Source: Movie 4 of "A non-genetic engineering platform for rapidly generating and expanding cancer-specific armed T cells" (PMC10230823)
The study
The authors culture human blood mononuclear cells with IL-2 and a bispecific antibody. One arm binds CD3 on T cells, the other binds PSMA, a prostate cancer surface antigen. They test how T cells carrying this antibody behave towards cancer cells.

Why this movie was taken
It is one of a set comparing four antibody formats and conventionally cultured (OKT3) T cells, each filmed with LNCaP (PSMA-positive) or PC-3 prostate cancer cells. Here T cells armed with the scFv-scFv format are with LNCaP. Cancer cells were plated 24 h before T cells were added, at two T cells per cancer cell. Single panel, greyscale transmitted light, no fluorescent marker. The methods give one image every 5 min for 10 h; the file repeats frames (about 121 distinct of 434). No clock, labels or scale bar are visible in the frames supplied, and scale is not stated.

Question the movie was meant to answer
How do the armed T cells move and distribute relative to the cancer cells, and does the state of the cancer cells change over time?

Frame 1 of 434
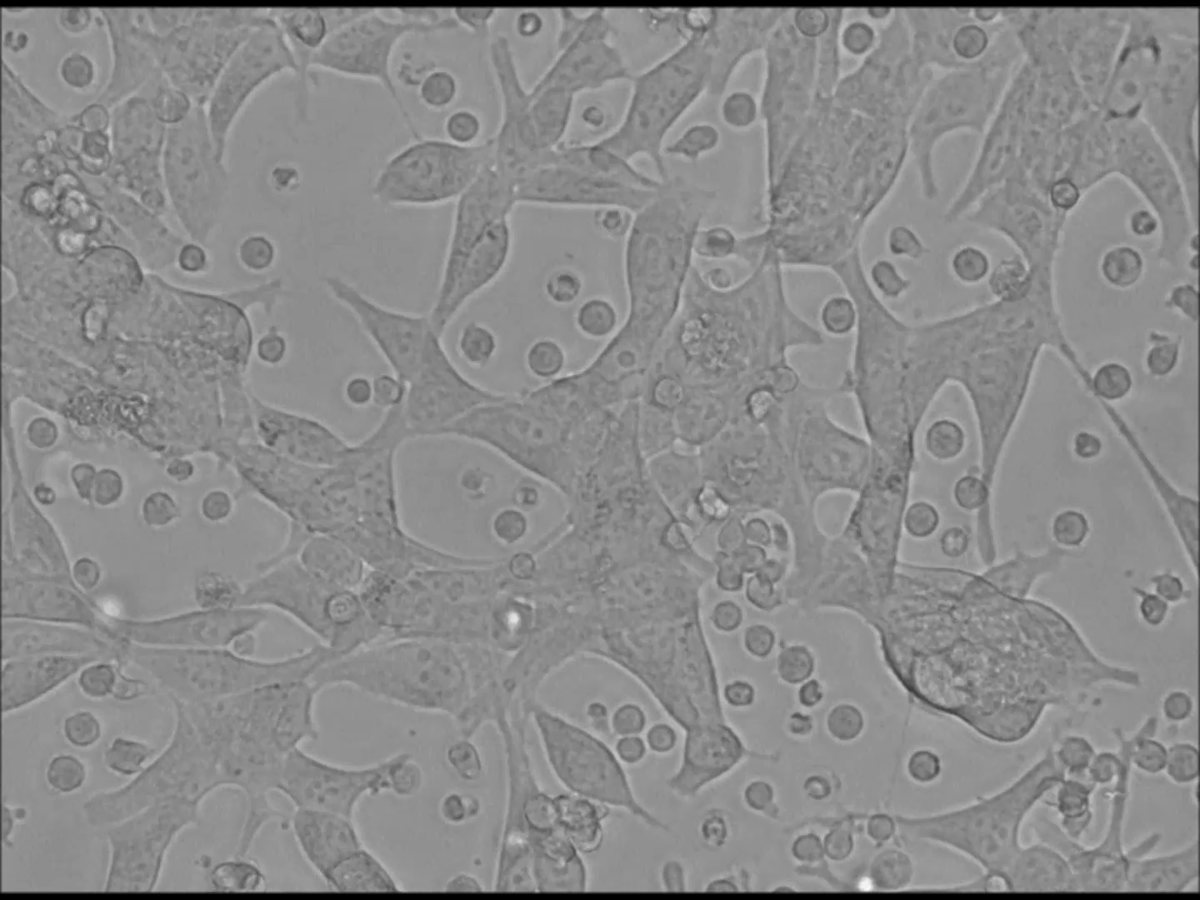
This is a two-cell killing system at its start. LNCaP prostate cancer cells, attached for a day, lie flat and spindle-shaped or polygonal, joined by long processes into a branching network. The small round cells, mostly in the gaps between them, are the added lymphocytes. Each armed T cell should carry the bispecific antibody with one arm on CD3, leaving the other free to bind PSMA on LNCaP.

In other work, such a bridge clusters CD3 at the contact and triggers T-cell signalling without the T-cell receptor having to recognise peptide–MHC. The T cell stops, polarises its granules toward the target and releases perforin and granzymes, which drive apoptosis; cytokines can also recruit and activate neighbours. The movie tests whether the T cells find, hold and damage the cancer cells.

For now most LNCaP cells look intact, with smooth edges and extended processes. Most lymphocytes are round and separate, though some have pointed or irregular outlines that suggest early crawling, and a few small groups already sit on or beside cancer cells. One swollen, granular mass and some coarse, vesicle-rich patches are present at the outset, probably stressed or piled-up cells, so they cannot be credited to killing during the movie. Without a marker, neither antibody binding nor activation is visible.

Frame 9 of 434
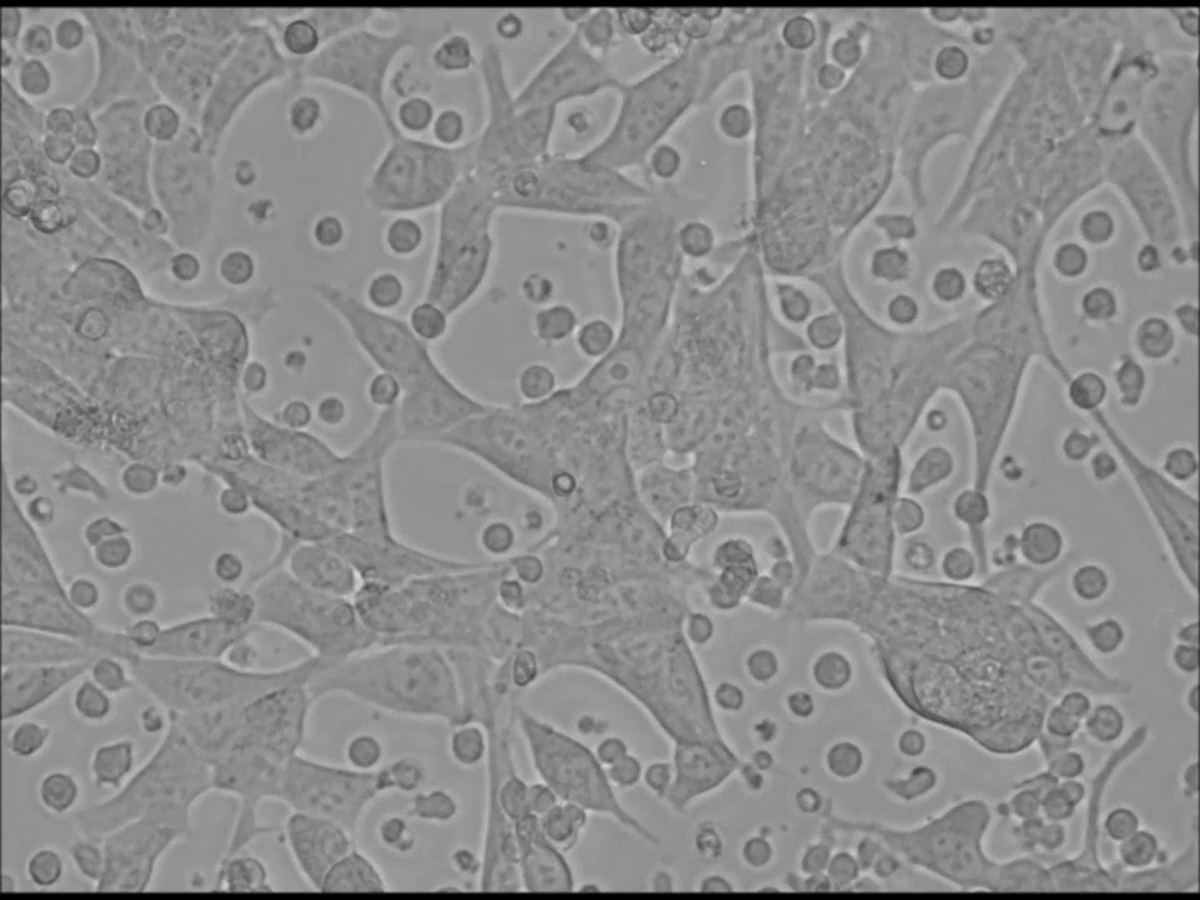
The armed lymphocytes are already searching and making contacts, while most LNCaP cells keep their shape. Allowing for repeated frames, only about 10 minutes have passed. Many lymphocytes have changed place, and a few are drawn out or bent, as expected of crawling cells, though some of the shifting may be settling or drift in the medium. Others stay put: one remains on the tip of a narrow LNCaP process and another on a thin process nearby, consistent with stable adhesion, perhaps through CD3–PSMA bridging.

In the central gap, a loose group of lymphocytes has packed into a tight clump, and others now gather against the swollen mass. At the upper edge, a knot of about ten lymphocytes appears within 5 minutes over the ends of two spindle LNCaP cells and stays there; it may have arrived as a ready-made cluster. Activated T cells commonly cluster this way, but no marker confirms activation here.

Below the mass, one LNCaP cell has withdrawn the arm that reached lymphocytes and now has a blunter end. This could be an early response to contact or ordinary motility; it is not yet evidence of killing.

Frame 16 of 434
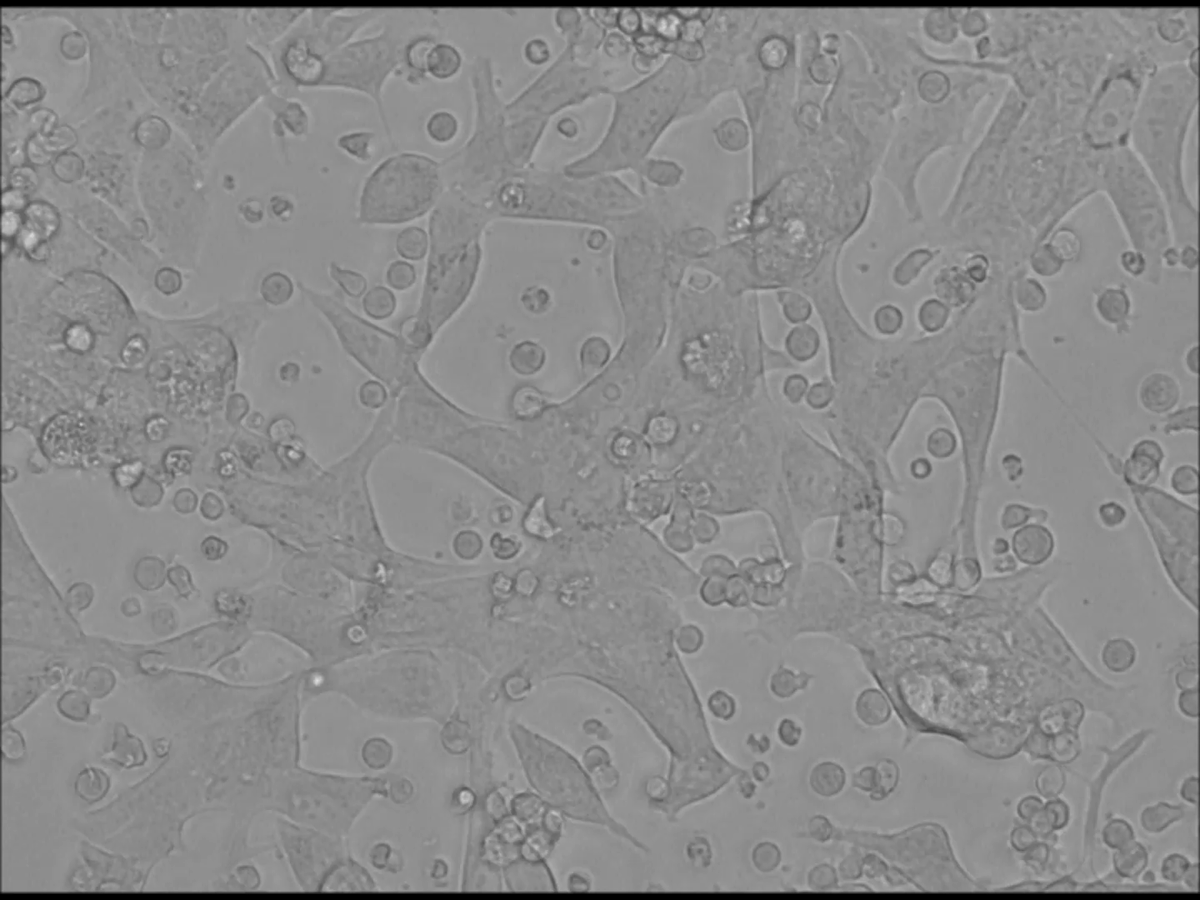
The lymphocytes are moving from search to retention, building small groups at LNCaP edges over about 10 more minutes. Between a slender LNCaP process and the upper border of the swollen mass, scattered lymphocytes draw together and press against both surfaces. Farther right, a second lymphocyte joins the one on the thin process, and that LNCaP cell then pulls the process back toward its body, leaving only a fine thread still anchored to its neighbour. The pair rides along with the shrinking process instead of letting go, which is good evidence of firm adhesion, perhaps through CD3–PSMA bridging. Contact may have prompted the withdrawal, but ordinary motility could also do this. The central clump persists, loosened into a flatter row.

The LNCaP network remains largely intact. One cell in the upper left has become more oval, joined to the cell above by a strand that belongs to that neighbour's tapering process. The rounding began before the focus shifted, so it is probably real, but retraction, preparation for division and early injury all remain possible. Bright granules and vesicles now stand out in several cancer cells and in the mass; because focus changed abruptly in this frame, they cannot yet be read as new damage.

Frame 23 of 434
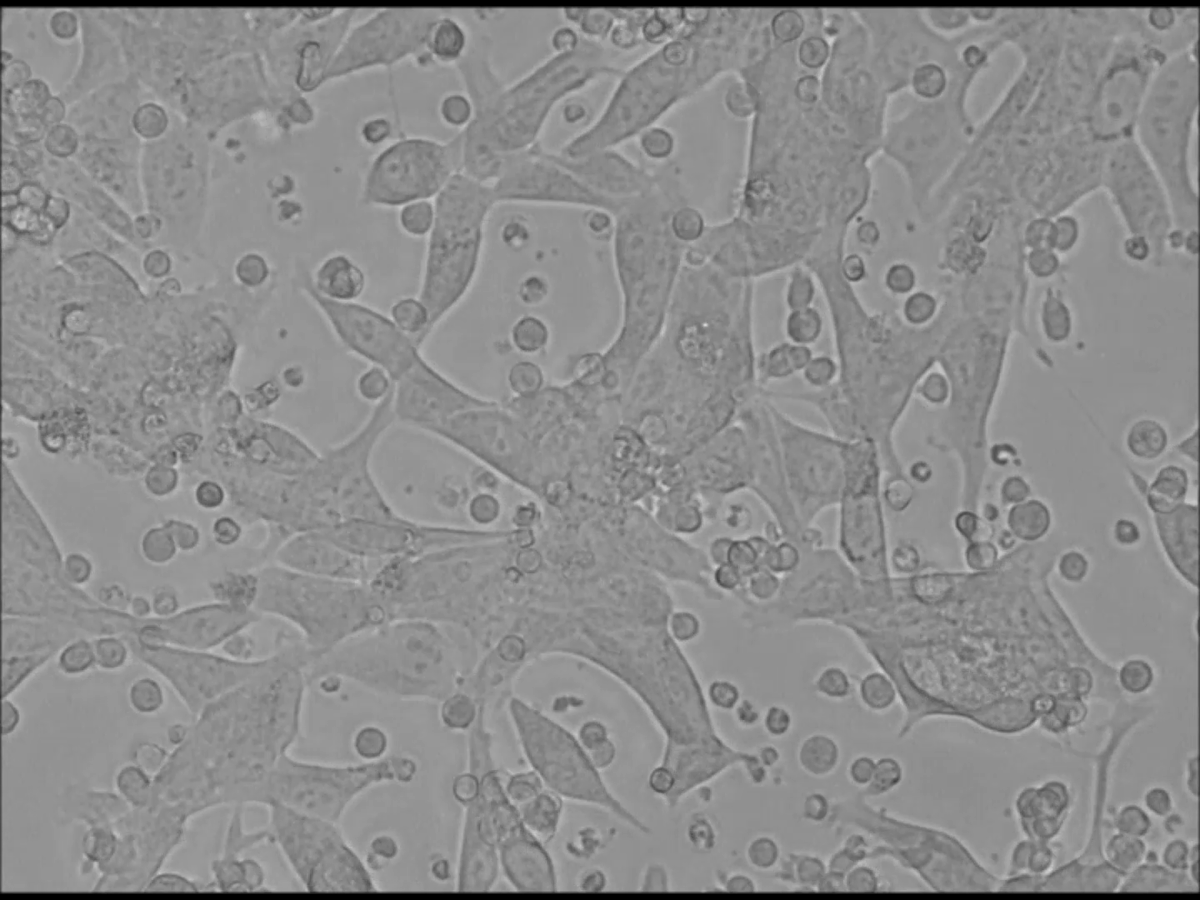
The lymphocytes are sorting into lasting and short-lived contacts, with no clear LNCaP killing in about 10 more minutes. Three now sit together along an LNCaP edge in the upper right, and others form a short chain beside the cell near the centre. The central clump also persists, and on the right the pair that rode the retracting process is still attached, now against the cell body. T cells pulling on one another or sharing a target surface could explain such groups, though none of it proves activation.

Other contacts are labile. The group wedged above the swollen mass has reshuffled: some cells have moved off, one round cell lies on the mass, and a small cluster stays at the faint end of the slender LNCaP process. Such turnover fits scanning, or antibody bridges too few to hold a cell.

The oval upper-left LNCaP cell has begun to lengthen again, with its pointed end, strand and neighbour contact still in place, which weakens division or early death. Bright granules faded with refocusing, so they were not new injury.

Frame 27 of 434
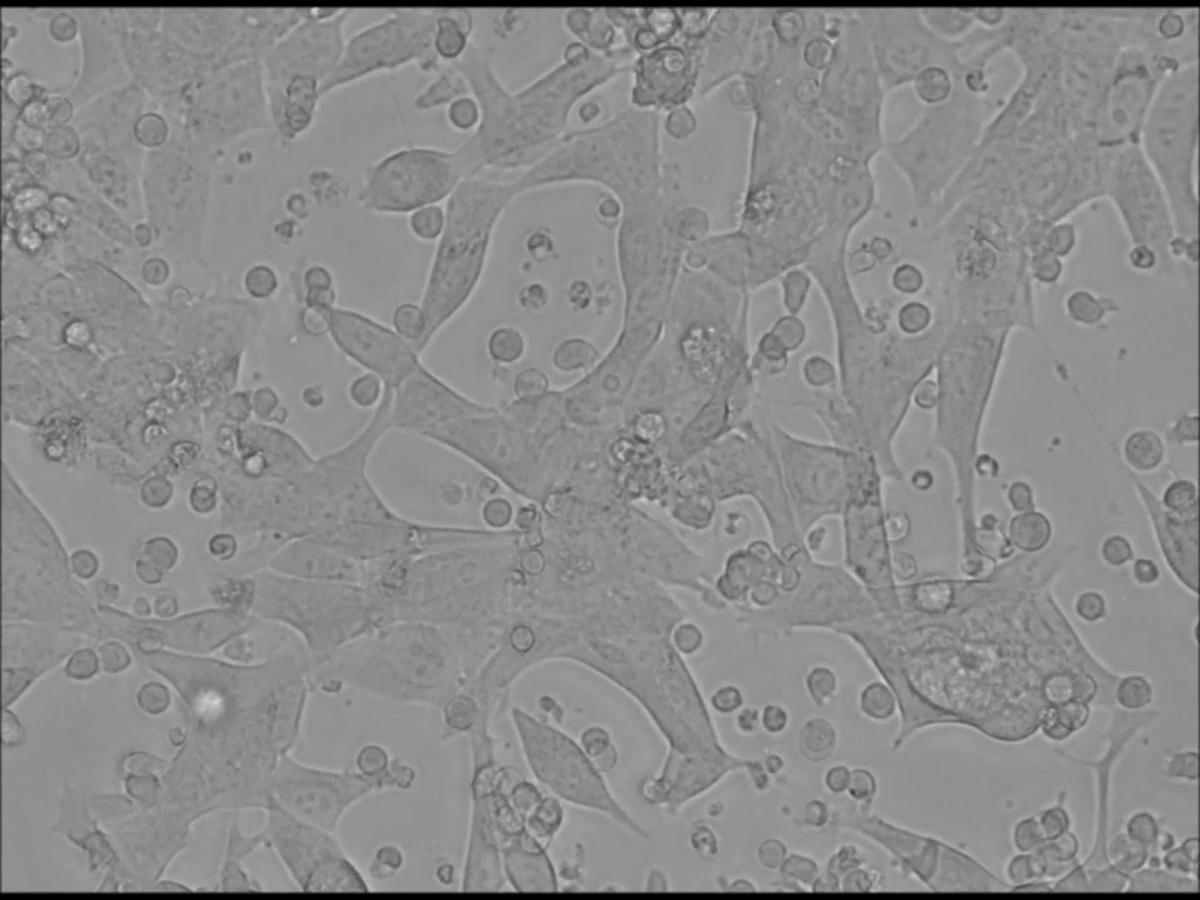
The first strong candidate for LNCaP killing appears in about 5 minutes. At the upper edge, a long spindle cell beneath a knot of lymphocytes has lost its extended body, and a compact, dark-rimmed cell with a rough, knobbly outline now sits against that knot. Such collapse fits loss of adhesion with actomyosin-driven contraction and blebbing, as in apoptosis or perforin injury. Mitotic rounding usually gives a smoother cell and takes longer, but only later frames can exclude it, and no marker shows granule release or caspase activity.

A second LNCaP cell, left of centre, responds more mildly: its tapered tip has become blunt just as lymphocytes that had hovered beside it stack onto it. Contact may have triggered withdrawal, or the arm may simply have retracted; its body and junctions remain intact.

The oval upper-left cell is unchanged with a lymphocyte against it, so contact alone does not bring immediate collapse. Most of the network persists.

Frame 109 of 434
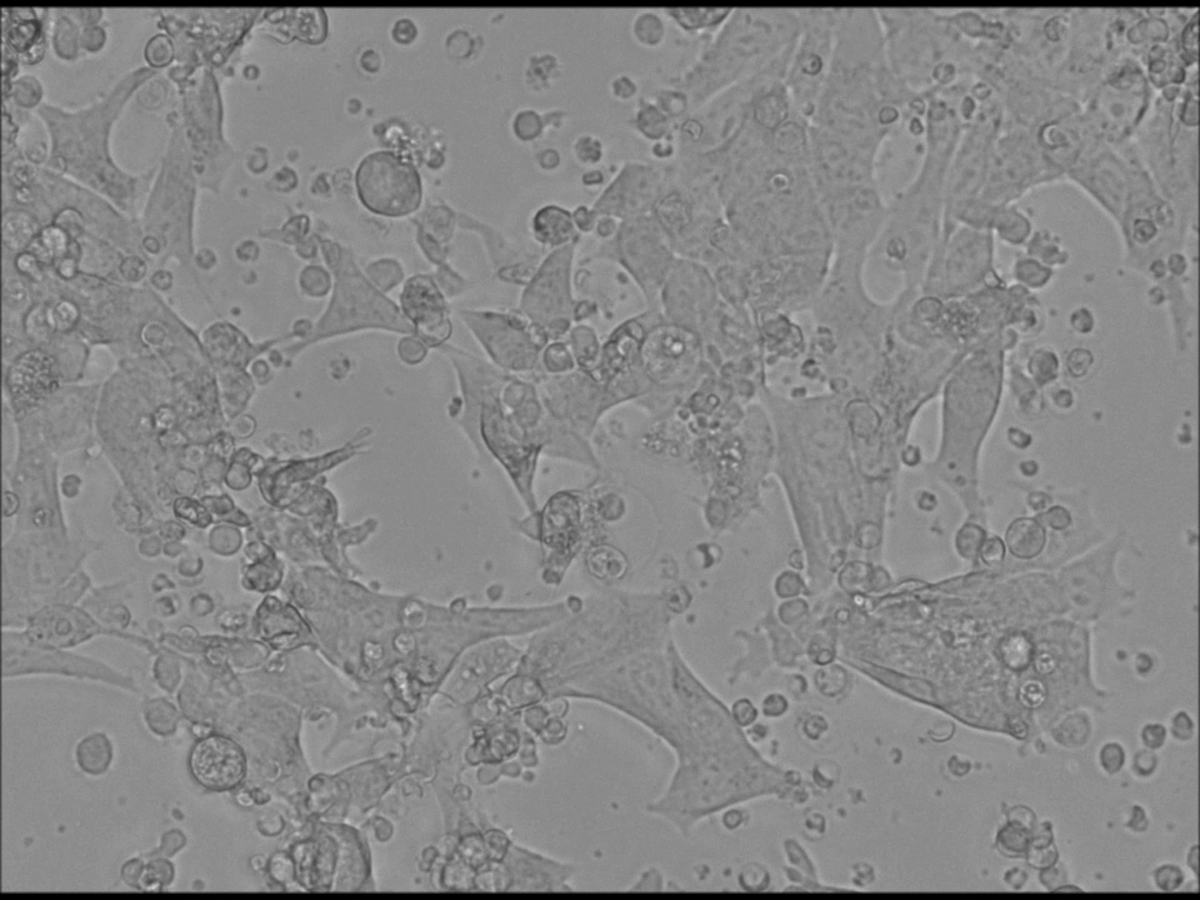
Armed lymphocytes and LNCaP cells have gone from scattered contacts to widespread injury in about two hours, which fits T-cell killing. The network around the former central junction has broken, leaving bare substrate bordered by contracted cells, vesicular remnants and lymphocyte clusters. Above this gap, the last LNCaP bridge thins and parts, ending in a spike beside a granular, shrunken cell.

The spindle cell below the junction gives the clearest sequence. Lymphocytes gather at its lower tip, small blebs break out along its still elongated margin at about 1.8 h, and within the next 10–15 minutes it shortens into a lumpy, blebbing body. Perforin–granzyme-driven apoptosis would produce blebbing and contraction, which argue against mitosis, though neither molecule is visible.

The oval cell of the upper left takes another course. The large neighbour joined to it shrivels and fragments at about 1.2–1.5 h; at about 1.6 h the oval cell becomes smooth and round, and it is now nearly isolated, still round and undivided. Division, lost attachment and early injury all remain possible.

Injury is uneven: the upper-right sheet remains broadly attached, and the swollen mass has spread into a broad, still anchored sheet despite adherent round cells. Uneven PSMA or T-cell engagement could explain this, but is unmeasured.

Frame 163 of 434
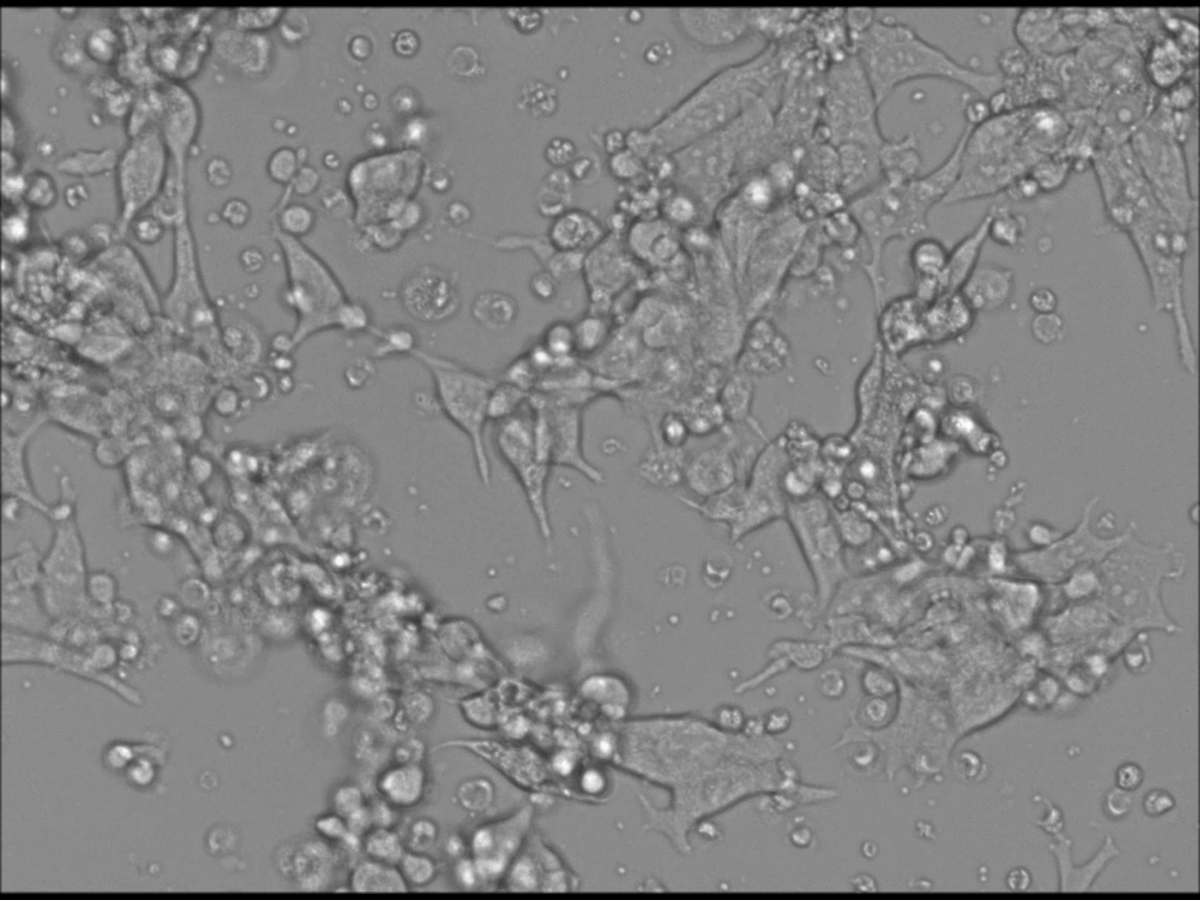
The LNCaP network is failing region by region over about 75 minutes, and some injured cells pass from contraction to apparent lysis. The broad cell below the central gap holds its upper edge at first while lymphocytes pile beneath it. It then parts from its right-hand neighbour and shortens into a lumpy strip, probably because cytotoxic injury weakens adhesion while actomyosin still pulls.

The granular, shrunken cell at the tip of the spike swells into a pale, rounded body over about 10 minutes, then collapses within about 5 minutes to a granular remnant. Pale balloons also form beside the spiked remnant across the gap. Both fit membrane failure (secondary necrosis, or direct perforin lysis), though no dye reports permeability. Refocusing brightened the clusters late on, so their shine is not evidence of death.

The upper-right sheet, earlier broadly attached, has now narrowed and opened gaps, so it was delayed rather than spared. The smooth round cell of the upper left has stayed undivided for well over an hour and is now angular, which weakens mitosis. Some spindle and polygonal cells still keep fine processes.

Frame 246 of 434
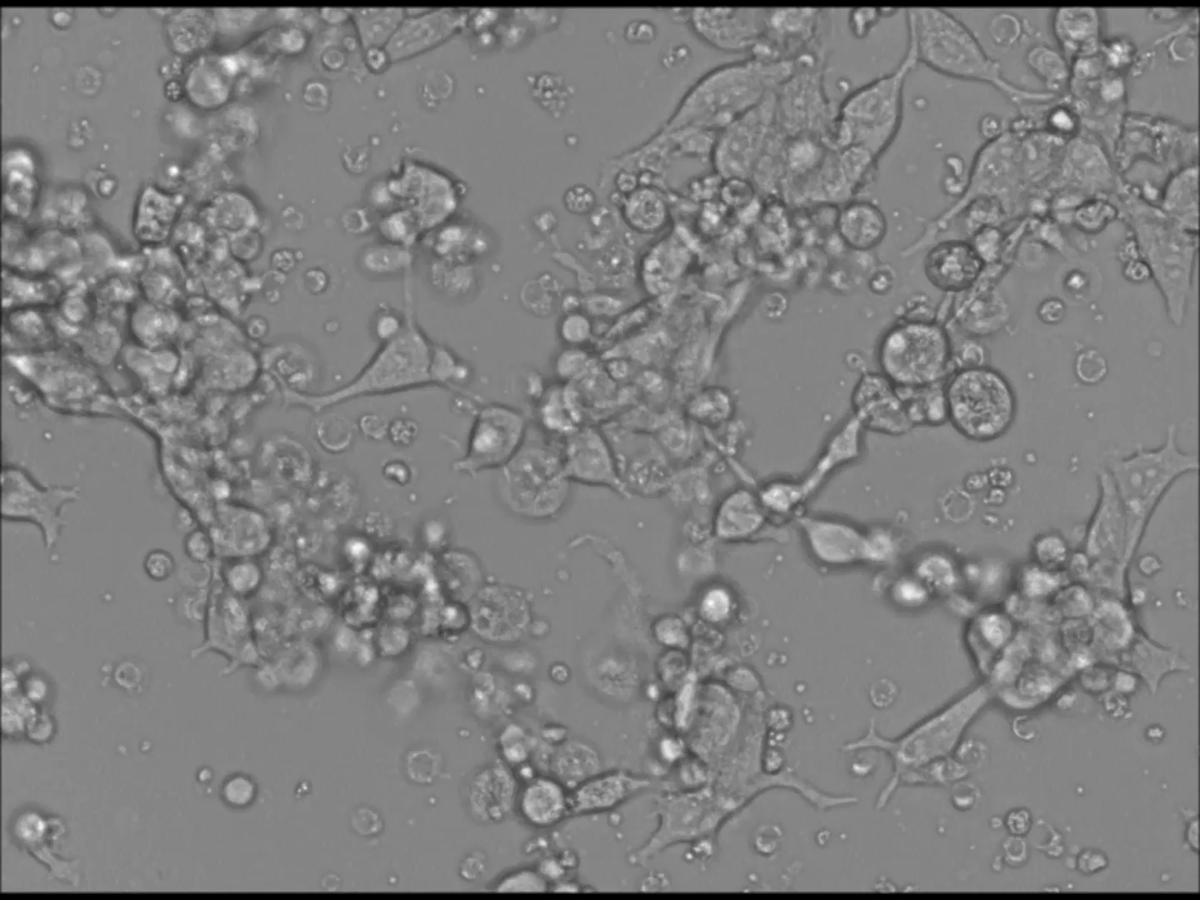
The killing now reaches most of the LNCaP network. Over nearly two hours, connected sheets have become contracted islands linked by thin strands. The broad lower-right sheet, which had spread from the swollen mass, has drawn into a compact mound of rounded cells and lymphocytes, with a few arms still anchored. Lost adhesion plus residual actomyosin tension would explain this, and each retraction exposes more bare substrate.

Swelling has become prominent as well. Two large, granule-filled spheres stand beside the right-hand chain; the upper one was an attached cell about 40 minutes ago and rounded up within about 15 minutes, while the lower one swelled more slowly from an already compacted cell. A pointed cell below the central island has given way to a pale balloon. Another balloon appears at the left mass within about 5 minutes, then fades without regaining shape. This fits failing membranes, probably from perforin or secondary necrosis; in other cells granzyme-activated gasdermins also cause it (PMC7794676), but no marker separates these routes.

Lymphocytes remain concentrated on the islands, suggesting retention. The triangular cell nevertheless keeps its arms with lymphocytes touching it, and some upper-right cells stay flat, so susceptibility or effective engagement still varies.

